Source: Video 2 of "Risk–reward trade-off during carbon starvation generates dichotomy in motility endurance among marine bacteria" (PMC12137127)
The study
The authors grow marine bacterial isolates in rich medium, then move them to medium without carbon. They use video microscopy and cell tracking to measure how each strain swims before and during about 2 days of carbon starvation.

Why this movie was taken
It shows Vibrio anguillarum strain 12B09 in the carbon-replete condition (50% Marine Broth), before starvation. The cells are unlabelled and filmed by phase contrast, x20 objective, at mid-depth in a 1 mm thick chamber. Single panel, about 0.65 x 0.65 mm. The methods subtract the median image of the video as background before tracking. Coloured lines are the computed tracks and the black numbers appear to be track identifiers; colours do not report a fluorescent marker. Stated to be 25 frames per second, shown in real time; no clock or scale bar is printed. Any visible overall drift was removed only later, before trajectory analysis.

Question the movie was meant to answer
Do cells of this strain swim in rich medium, what share of them, and how fast?

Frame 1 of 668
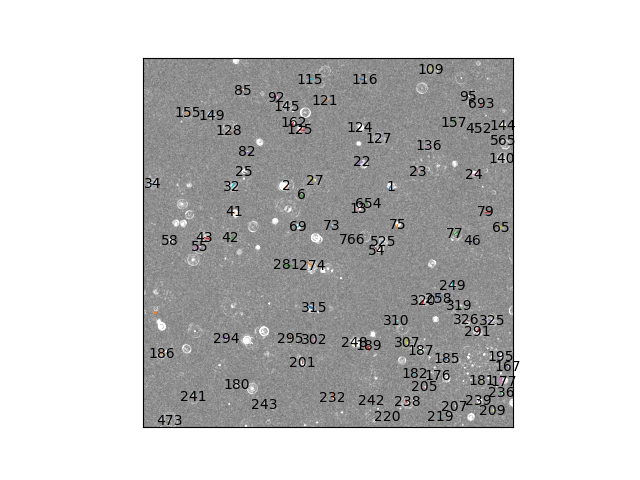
The system is a suspension of *Vibrio anguillarum* 12B09, a Gram-negative rod a couple of micrometres long, swimming freely in three dimensions far from the chamber walls. In this species a polar, sheathed flagellum pushes the cell, and in marine vibrios its motor is typically driven by sodium ions flowing inward. Respiration of organic carbon maintains that sodium gradient, partly through a sodium-pumping NADH dehydrogenase. Polar-flagellated vibrios commonly run forward, reverse when the motor switches direction, and reorient with a flick, a pattern that chemotaxis biases toward nutrients.

Here the cells sit in 50% Marine Broth, so fuel should not limit the motor. The movie sets the fed baseline, the swimming fraction and speed, against which up to two days of carbon starvation will be judged.

At this moment the cells are dispersed through the depth of the medium: some appear as compact spots near the focal plane, others as rings because they lie above or below it. Small spots are denser toward one corner, possibly a local cluster or debris. Many objects carry identifiers, but their tracks are only stubs, so swimmers cannot yet be told from cells that merely diffuse or drift. Subtracting the median image would also hide any cell that stays fixed.

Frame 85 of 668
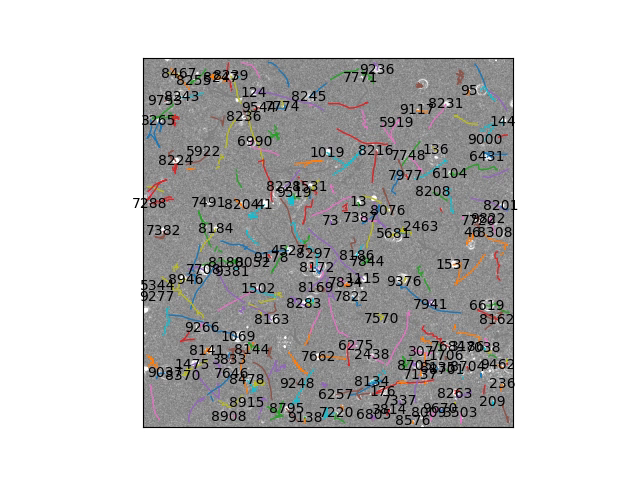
Many of the fed cells are actively swimming. Over about 3.4 s, dozens trace smooth paths tens of micrometres to more than 100 µm long, far beyond what Brownian motion could carry a bacterium. The paths point in all directions, so a shared current cannot explain them. Within the first half second the fastest cells, such as 125, 65 and 654, cover roughly 40 to 47 µm, or 85 to 100 µm/s. Such speed is possible for vibrios with sodium-driven polar motors; motile *V. alginolyticus* average about 48 µm/s [PMC4659942].

Gentle arcs are interrupted by sharp V-shaped turns and doubled-back segments. These fit motor reversals and flicks, although the flagellum is unresolved. Tight, jagged knots could be cells turning repeatedly or weakly motile cells, but localization jitter could also produce them.

A minority, including 13, 73, 95 and 136, stay near their starting positions and are probably not swimming. Most early identifiers are replaced as swimmers cross the focal depth or tracking breaks, so identifier numbers cannot give the motile fraction.

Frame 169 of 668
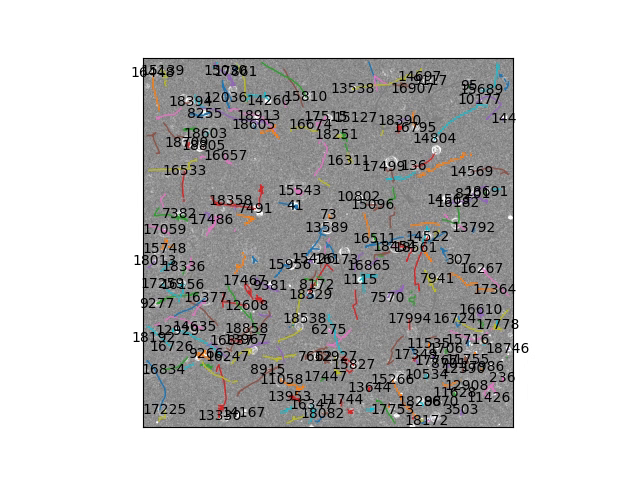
The fed population keeps swimming at a broadly steady level: after another 3.4 s, long paths still run in all directions, with no obvious slowing, common heading or gathering. Individual swimmers turn over as they pass through the focal depth, while similar ones replace them. Such persistence fits motors continuously powered by the cells' ion gradient, though neither gradient nor motor is seen.

Smooth arcs, some exceeding 100 µm, again coexist with acute turns. One pair of nearly parallel segments next to 136 could be a reversal with little reorientation, whereas kinked paths better fit a reversal followed by a flick.

Cells 73 and 95 hardly move, supporting a non-swimming minority. Cell 136, however, is now displaced by roughly 45 µm at a steady crawl of less than 20 µm/s, so my earlier grouping of it with probable non-swimmers is doubtful. Cell 307 covers about 40 µm in the movie's first half second, then lingers for several seconds, and now runs nearly 200 µm in 2.5 s, about 75 to 80 µm/s. That fits a swimmer that paused or turned repeatedly and then resumed, unless the tracker switched cells.

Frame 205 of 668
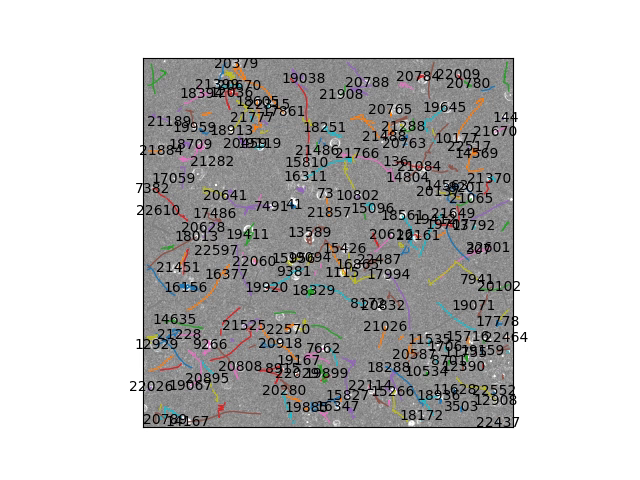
The fed cells keep swimming at an undiminished level over this 1.4 s, so their flagellar motors are probably still well powered. Paths still point in every direction. The long arc passing near 19038 belongs to 15810, which covers about 105 µm at roughly 75 µm/s. Cell 19038 itself, an identifier absent at the last note, runs some 40 µm and then doubles back about 25 µm, as expected after a motor reversal. Cell 7941 draws its own V, with two arms of about 45 µm, which again suggests a reversal with strong reorientation.

Cells also appear to differ in vigour. The label of 136 shifts steadily by about 30 µm, roughly 20 µm/s, while 8172 advances nearly 100 µm. Labels for 41, 144 and 10802 hardly move, which argues against bulk flow and fits a non-swimming minority.

Cell 73, which I placed in that minority, shifts about 35 µm, mostly in the last half second. That assignment is now doubtful: it may have resumed swimming, or the tracker may have switched cells. Track 95 has disappeared, so its cell can no longer be judged.

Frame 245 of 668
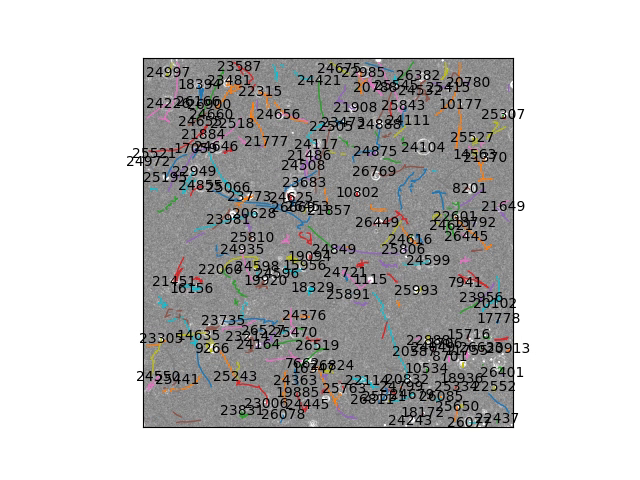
The fed population keeps swimming with no sign of slowing, and cells followed throughout these 1.6 s let typical speeds be read more directly. Cell 20832 covers roughly 130 µm along an almost straight path, about 80 µm/s; 20628 covers about 90 µm and 1115 about 50 µm, roughly 55 and 30 µm/s. The spread may reflect differences in motor drive or turning, but swimming partly toward or away from the objective would also lower the projected speed.

Cells 10802, 21857 and 18329 shift by only about 5 µm, supporting a non-swimming or barely motile minority amid fast neighbours.

Tracks 41, 73, 136 and 144 have ended. Near 41's position a bright cell now carries 24625, probably the same cell renumbered, so a lost track need not mean that a cell swam away. Kinked paths, such as the one below 26769, are still consistent with repeated reorientation.

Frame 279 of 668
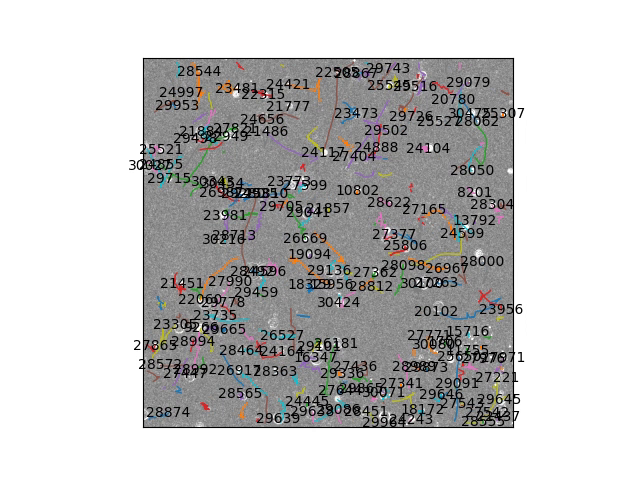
The fed cells keep swimming without visible decline, and those followed through these 1.4 s moved steadily, consistent with sustained motor drive. Cells 22505, 21486, 23773 and 21777 travel roughly 95, 85, 75 and 75 µm in different directions, or about 55 to 70 µm/s. Together with earlier cells, this suggests that many swimmers cruise well below the 85 to 100 µm/s of the fastest, although movement in depth still lowers these projected values.

Reversals also mask speed, and one cell shows two in quick succession. Cell 24117 turns right at the start, backs up about 24 µm in 0.4 s, then turns again and swims about 40 µm back along the same line, past where it began. It ends only about 20 µm from its start, so a small net displacement need not mean a weak motor. Both turns nearly retrace the path, as expected if the motor switched rotation without an obvious flick.

Cells 10802, 13792, 19094, 25307 and 21857 shift only 2 to 4 µm, all the same way, so slow drift of the medium or stage carries them and they do not propel themselves. Whether they lack a flagellum, have a stopped motor or are dead cannot be seen.

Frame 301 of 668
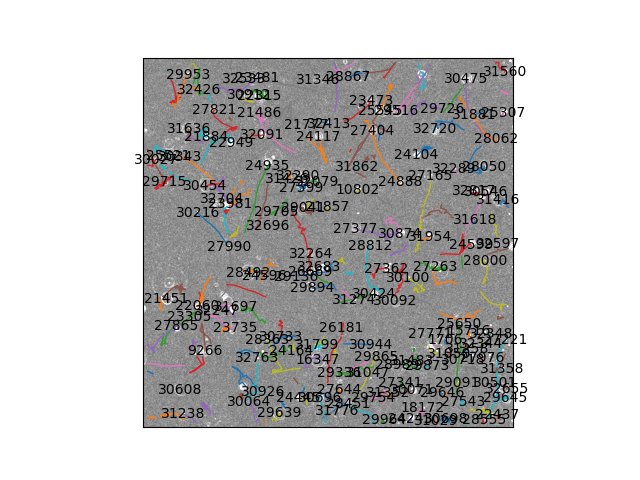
The fed cells keep swimming at an undiminished level over this 0.9 s. Cell 24117, which turned twice in the last interval, reverses again: it advances about 17 µm, stops gaining ground, then returns roughly 45 µm almost along its incoming line, at around 75 µm/s. Probably its motor switched rotation without a sharp reorientation. In *V. alginolyticus*, reversals alternate with flicks, which occur when forward motion resumes after a reversal [PMC4659942]. Two near-retracing turns in a row therefore do not fit a clear flick at every second turn, unless the flick was small or hidden by the projection.

Cells 24888, 27165, 29953 and 27404 travel about 50 to 75 µm in different directions (roughly 60 to 85 µm/s), while 22505 swims out of view. Cell 26669 also progresses about 55 µm along a jagged path at about 60 µm/s; such zigzags can therefore accompany vigorous, directed swimming and may reflect body wobble or localization error.

Cells 10802, 25307, 18172 and 21857 still barely move, which sustains the evidence for a non-swimming minority.

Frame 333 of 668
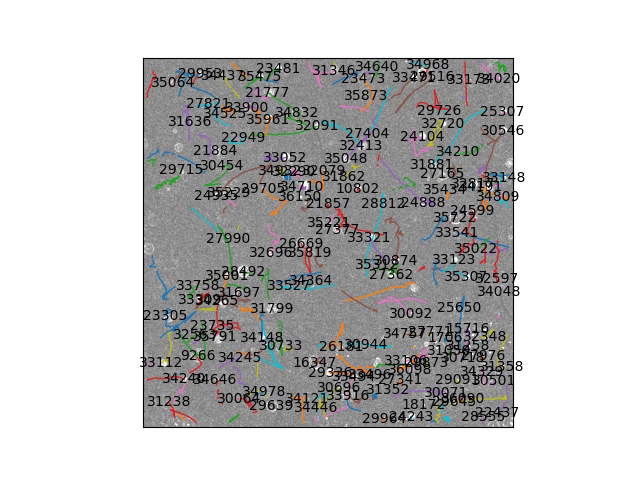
The fed cells keep swimming vigorously over this 1.3 s, and some reverse or reorient within a second, so their net displacement understates their motor activity. Cell 26669, which ran about 55 µm in the last interval, turns round at the start of this one and swims about 55 µm back beside its outward path, at 45 to 50 µm/s. Cell 27404, a fast swimmer in the last interval, moves about 25 µm, then largely retraces that step and ends within roughly 10 µm of its start. Cell 27377 swims about 45 µm, turns sharply about halfway through and leaves about 40 µm on a new heading. The first two fit a motor reversal with little reorientation. The third could be a reversal plus flick, as in other polar-flagellated vibrios, though no flagellum is resolved.

Cells that keep a steadier course show sustained drive: 24935, 32091 and 21777 cover roughly 90 to 105 µm in different directions, about 70 to 80 µm/s. Cell 23473 progresses steadily at only about 30 µm/s, through weaker drive or tilt out of the focal plane.

Cells 10802, 25307, 18172 and 21857 remain nearly in place. Unlike 27404, they show no excursions, which strengthens their assignment as non-swimmers.

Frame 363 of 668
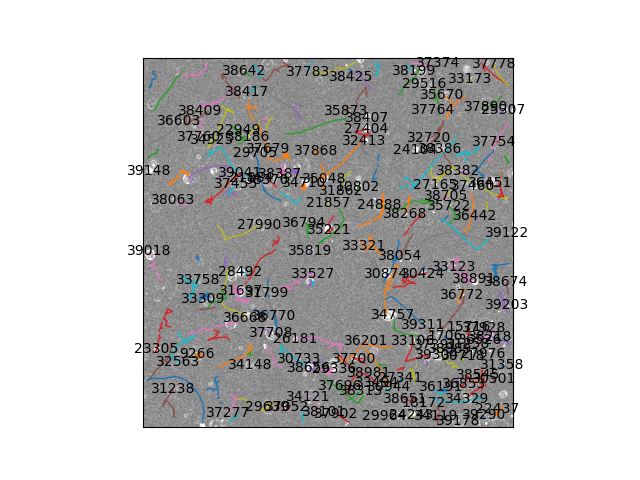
The fed population keeps swimming without visible decline over this 1.2 s. Cells 26181, 24888 and 27990 travel roughly 80, 75 and 60 µm in different directions, or about 50 to 70 µm/s, fitting flagellar motors that stay well powered. Cell 27990 leaves the corner of a V-shaped path on a steady course, as expected after a reversal with strong reorientation. Cell 29705 dwells briefly before covering about 65 µm, perhaps because it reversed or was turned toward the objective. Cell 27404 makes another out-and-back excursion of about 20 µm; repeated reversals could explain this, though a track swap is possible.

Cells 10802, 21857, 18172, 25307 and 35819 all shift only about 2 to 4 µm, and in the same direction. This shared displacement of 2 to 3 µm/s again fits a slow drift of the medium or stage rather than propulsion. It is far too small to explain the swimmers.

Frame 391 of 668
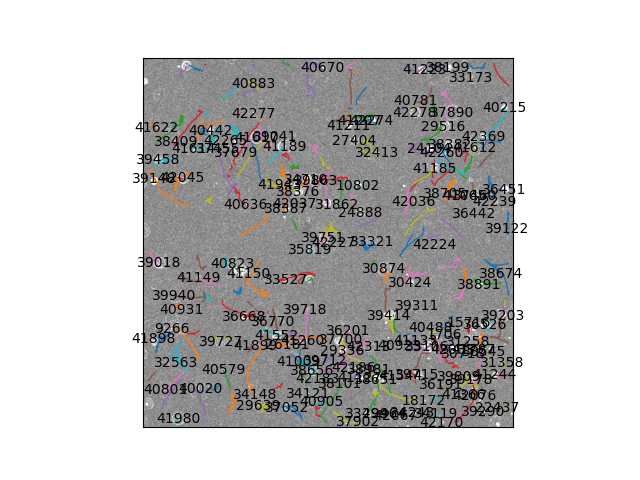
The fed population keeps swimming at an undiminished level over this 1.1 s. Cells 39041, 29516, 38409 and 34148 travel roughly 90, 80, 70 and 55 µm on different headings, about 50 to 80 µm/s. This matches the earlier intervals and fits flagellar motors still well supplied with ion-motive force.

Cell 26181, a steady swimmer in the last interval, moves about 35 µm further, then doubles back and regains some 20 µm more slowly. Probably its motor reversed with little reorientation. Its net 18 µm would wrongly make it look weak, so runs and reversals can alternate in one vigorous cell.

Cells 10802, 35819 and 18172 again shift at most about 4 µm, all in the same direction, as do 36442 and 33173. This supports slow drift of medium or stage carrying cells that do not propel themselves. Tracks 21857 and 25307 have ended, so those two can no longer be judged.

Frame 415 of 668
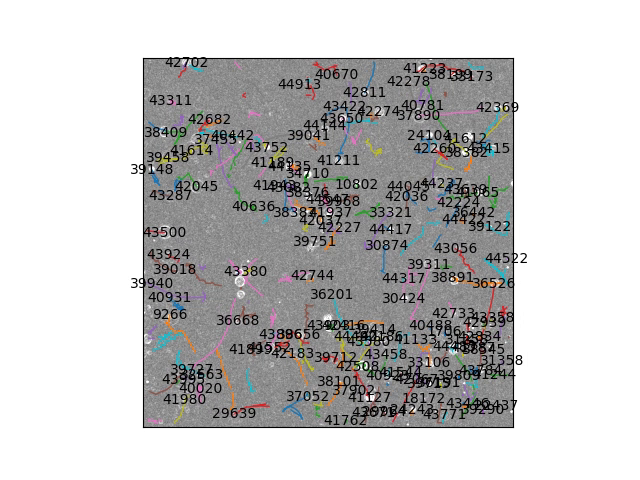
The fed population keeps swimming at an undiminished level over this 1.0 s. Cells 42224, 39311, 36526 and 36201 progress steadily by roughly 85, 75, 73 and 69 µm, about 70 to 90 µm/s, as in earlier intervals and as expected if their flagellar motors stay well powered. These four all head broadly the same way, but 39041 travels about 60 µm across that direction and 39727 about 70 µm nearly opposite, so flow is not carrying them.

Output also varies within single cells. Cell 38409, which covered about 70 µm last time, now gains only about 25 µm while changing heading, probably because it reoriented or tilted in depth. Cell 42036 moves some 20 µm, then regains about half of it, consistent with a motor reversal.

Cells 10802, 18172, 36442 and 33173 shift by no more than about 4 µm, again in the shared drift direction, which supports a non-swimming minority. Tracks 35819, 26181 and 27404 have ended, so those cells can no longer be followed.

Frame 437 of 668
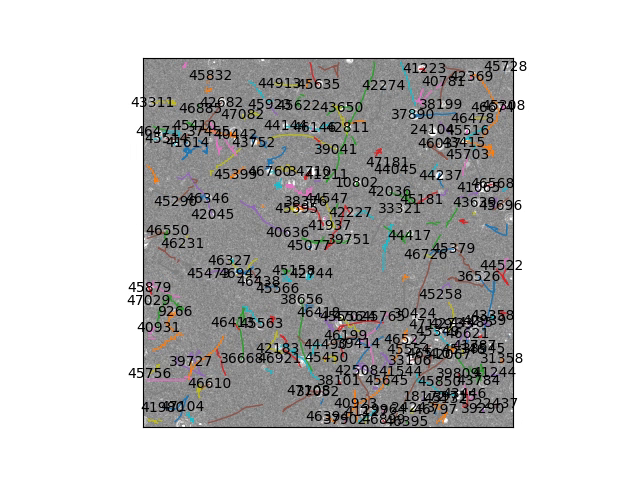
The fed population keeps swimming at an undiminished level over this 0.9 s. Cells 40636, 38656, 39751, 42045 and 39041 progress steadily by roughly 75, 60, 60, 55 and 55 µm, or about 60 to 85 µm/s, again as expected if flagellar motors stay well powered. Cell 38656 heads broadly opposite to 42045, so a common flow cannot explain them.

Cell 39727, which ran about 70 µm last time, advances only slightly, then regains roughly 30 µm beside a V-shaped path. Probably its motor reversed, with some reorientation between the two runs. Cell 36526, also a steady swimmer before, gains little at first and then leaves on a new heading; a reversal could explain this, but so could a tilt in depth.

Cells 10802, 18172, 22437 and 31358 shift by only about 4 µm or less, which fits slow drift of non-swimmers. Tracks 36442 and 33173 have ended, so those two can no longer be judged.

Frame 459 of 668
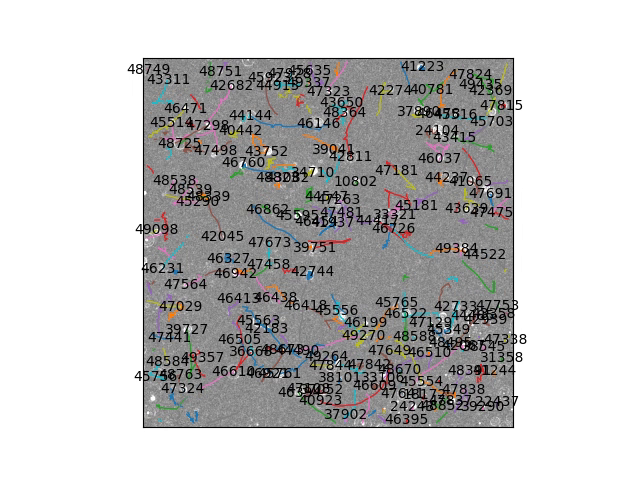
The fed population keeps swimming with no sign of slowing over this 0.9 s. Cells 46726, 45703, 40923 and 46231 make steady runs of roughly 75, 70, 60 and 55 µm, about 65 to 85 µm/s, as expected if their flagellar motors stay well powered. Cell 46231 heads nearly opposite to 45703, so flow is not carrying them.

The cells that had just turned now show what follows. Cell 39727 continues its new run for about 55 µm, and 36526 covers about 40 µm in 0.6 s before its track ends. Full-speed swimming after a turn fits brief motor reversals and makes tilt in depth a less likely explanation for 36526.

Cell 39041, a steady swimmer before, ends only about 4 µm from its start, but meanwhile it wanders back and forth over about 15 µm, which 10802, 22437 and 31358 do not do. It may be turning repeatedly or swimming along the optical axis, or its identifier may have passed to another cell. A small net shift alone therefore cannot establish that a cell is non-motile.

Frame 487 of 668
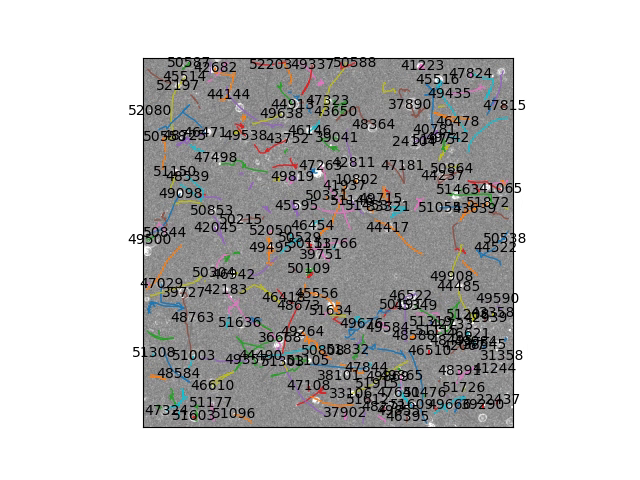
The fed population keeps swimming at an undiminished level over this 1.1 s. Cells 48763, 42183, 48673 and 49098 make steady runs of roughly 100, 95, 80 and 75 µm, about 70 to 90 µm/s, as expected if their flagellar motors stay well powered. Cell 46471 moves about 55 µm nearly opposite to 42183, so flow is not carrying them.

Reversals again hide motor output. Cell 42045 pushes on briefly, then doubles back and ends about 20 µm behind its start. Cell 39751 gains roughly 30 µm, then gives back about half in the last 0.3 s. Both were steady swimmers two notes ago. Cell 39727 still holds the run that followed its turn, adding about 65 µm.

Cell 39041, which only wandered last time, is clearly swimming: it runs about 30 µm at nearly 50 µm/s, turns sharply, and covers another 30 µm at about 60 µm/s on a heading some 140° away. Its net shift of about 20 µm hides this, and the turn could be a reversal with a flick. The shared drift of about 4 µm in 10802, 31358, 22437 and 41244 shows no such excursions, so those four still fit non-swimmers.

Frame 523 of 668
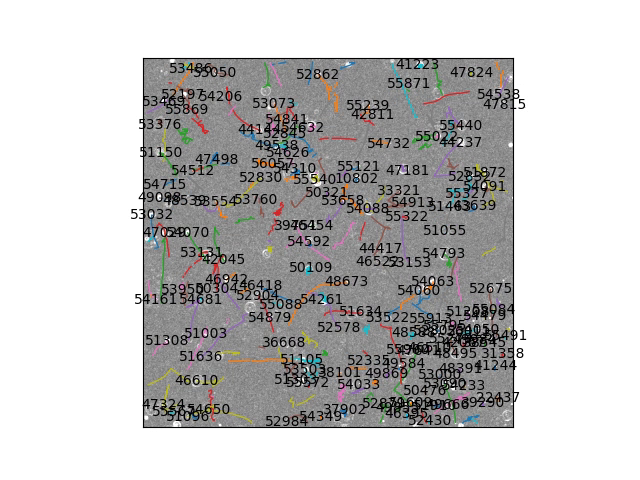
The fed population keeps swimming at an undiminished level over this 1.4 s. Cells 48673, 51636, 42811, 47029 and 44144 make steady runs of roughly 95, 90, 90, 90 and 80 µm, about 55 to 65 µm/s, as expected if their flagellar motors stay well powered. Cell 51636 heads nearly opposite to 48673, so flow is not carrying them.

The cells that had just doubled back now differ. Cell 39751 keeps its new heading and covers about 65 µm. Cell 42045 turns round once more, about 0.8 s after its last reversal, and swims about 55 µm the other way. Both kept swimming at speed, which strengthens the reading that they reversed rather than stalled, and shows that the length of a run varies between cells. Cell 39041 holds its latest heading for another 30 µm in 0.4 s, about 75 µm/s, before its track ends.

Cells 10802, 31358, 22437, 41244 and 39290 again shift only by drift-sized amounts, at most about 5 µm. All except 10802 lie in one crowded region, so some of these apparent non-swimmers could be clustered cells or debris.

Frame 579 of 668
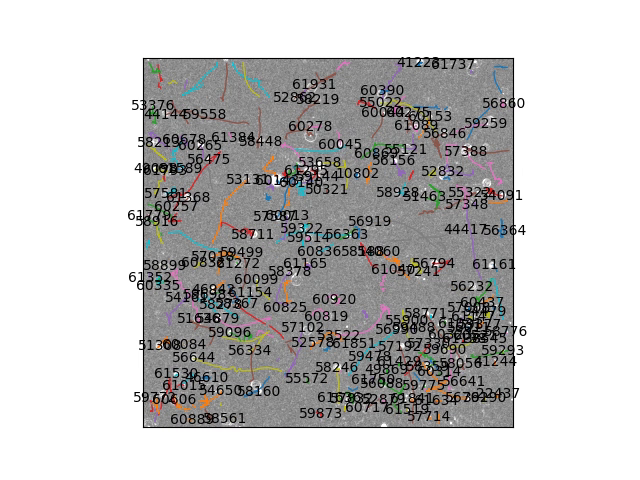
The fed population keeps swimming at an undiminished level over this 2.2 s, and single cells now show how long a run can last. Cells 44144, 44417 and 53131 each travel roughly 150 to 170 µm at a steady rate, about 70 to 75 µm/s. Cells 44144 and 44417 head nearly opposite ways, so flow is not carrying them. Cell 44144 turns round at the very start of this interval: it first retraces the end of its previous path, then continues along a new, gently bending line. Its flagellar motor therefore probably reversed about when the interval began and has driven a single run for about 2 s since.

Cell 56475 runs about 95 µm at roughly 60 µm/s, then turns and regains some 15 µm along its incoming line in the last quarter second, as expected if its motor reversed without a flick. Cell 49098, a fast swimmer earlier, ends only about 50 µm away, partly because it turns more than once and partly because it swims at about 30 µm/s between turns, perhaps through tilt in depth or weaker drive.

Cells 10802, 41244, 22437, 39290 and 50321 shift about 5 to 9 µm in a shared direction. That shift grows roughly with time, supporting drift. Because 50321 and 10802 lie outside the crowded region, clustering cannot explain every apparent non-swimmer.

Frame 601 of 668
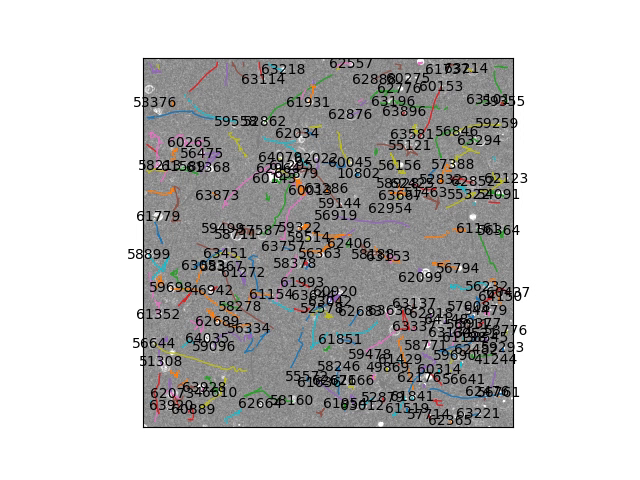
The fed population keeps swimming at an undiminished level over this 0.9 s. Cells 61161, 52862, 56919, 60153 and 59558 cover roughly 70, 65, 60, 55 and 55 µm, about 60 to 80 µm/s. This matches earlier intervals and fits flagellar motors that stay well powered. Cell 56919 heads nearly opposite to 59558, so flow is not carrying them.

Cell 44144 advances about 30 µm further, then regains some 15 µm just before its track ends. Its run, nearly 200 µm long, thus lasted about 2.5 s between two apparent reversals. Probably its motor reversed again with little reorientation, so even a long run can end abruptly in a vigorous swimmer. A track swap remains possible.

Cells 10802, 41244 and 58776 shift by at most about 4 µm, supporting a persistent non-swimming minority. Cell 10802 has now stayed nearly in place, apart from drift, for about 16 s. Tracks 22437, 39290 and 50321 have ended, so those cells can no longer be judged.

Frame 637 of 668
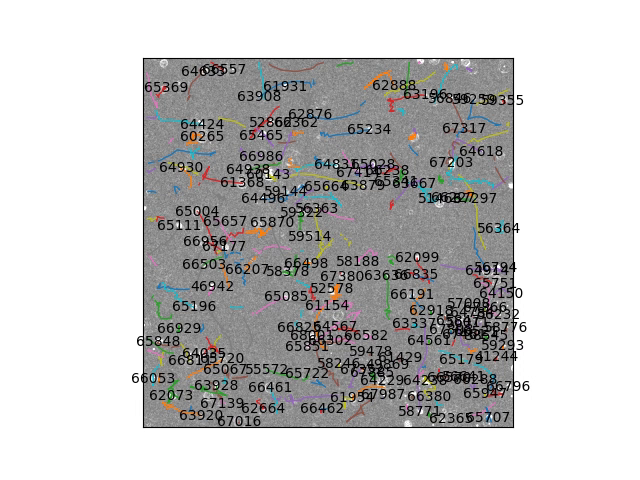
The fed population keeps swimming at an undiminished level over this 1.4 s. Cells 58771, 61154 and 59144 run steadily for roughly 115, 100 and 95 µm, about 65 to 80 µm/s, as expected if their flagellar motors stay well powered. Cell 59144 heads nearly opposite to 61154, so flow is not carrying them.

Cell 52862, a steady swimmer last time, goes on about 35 µm for half a second, then turns back and ends within roughly 15 µm of its start, consistent with a motor reversal with little reorientation. Cell 56363 does the converse: it gains almost nothing at first, then runs about 80 µm, perhaps after a turn or a tilt in depth.

Cells 41244, 58776, 58246, 49869 and 59478 shift only about 5 µm, all in the same direction, fitting drifting non-swimmers. Track 10802, the longest-followed apparent non-swimmer, has ended. A lost track does not show that its cell began to swim.

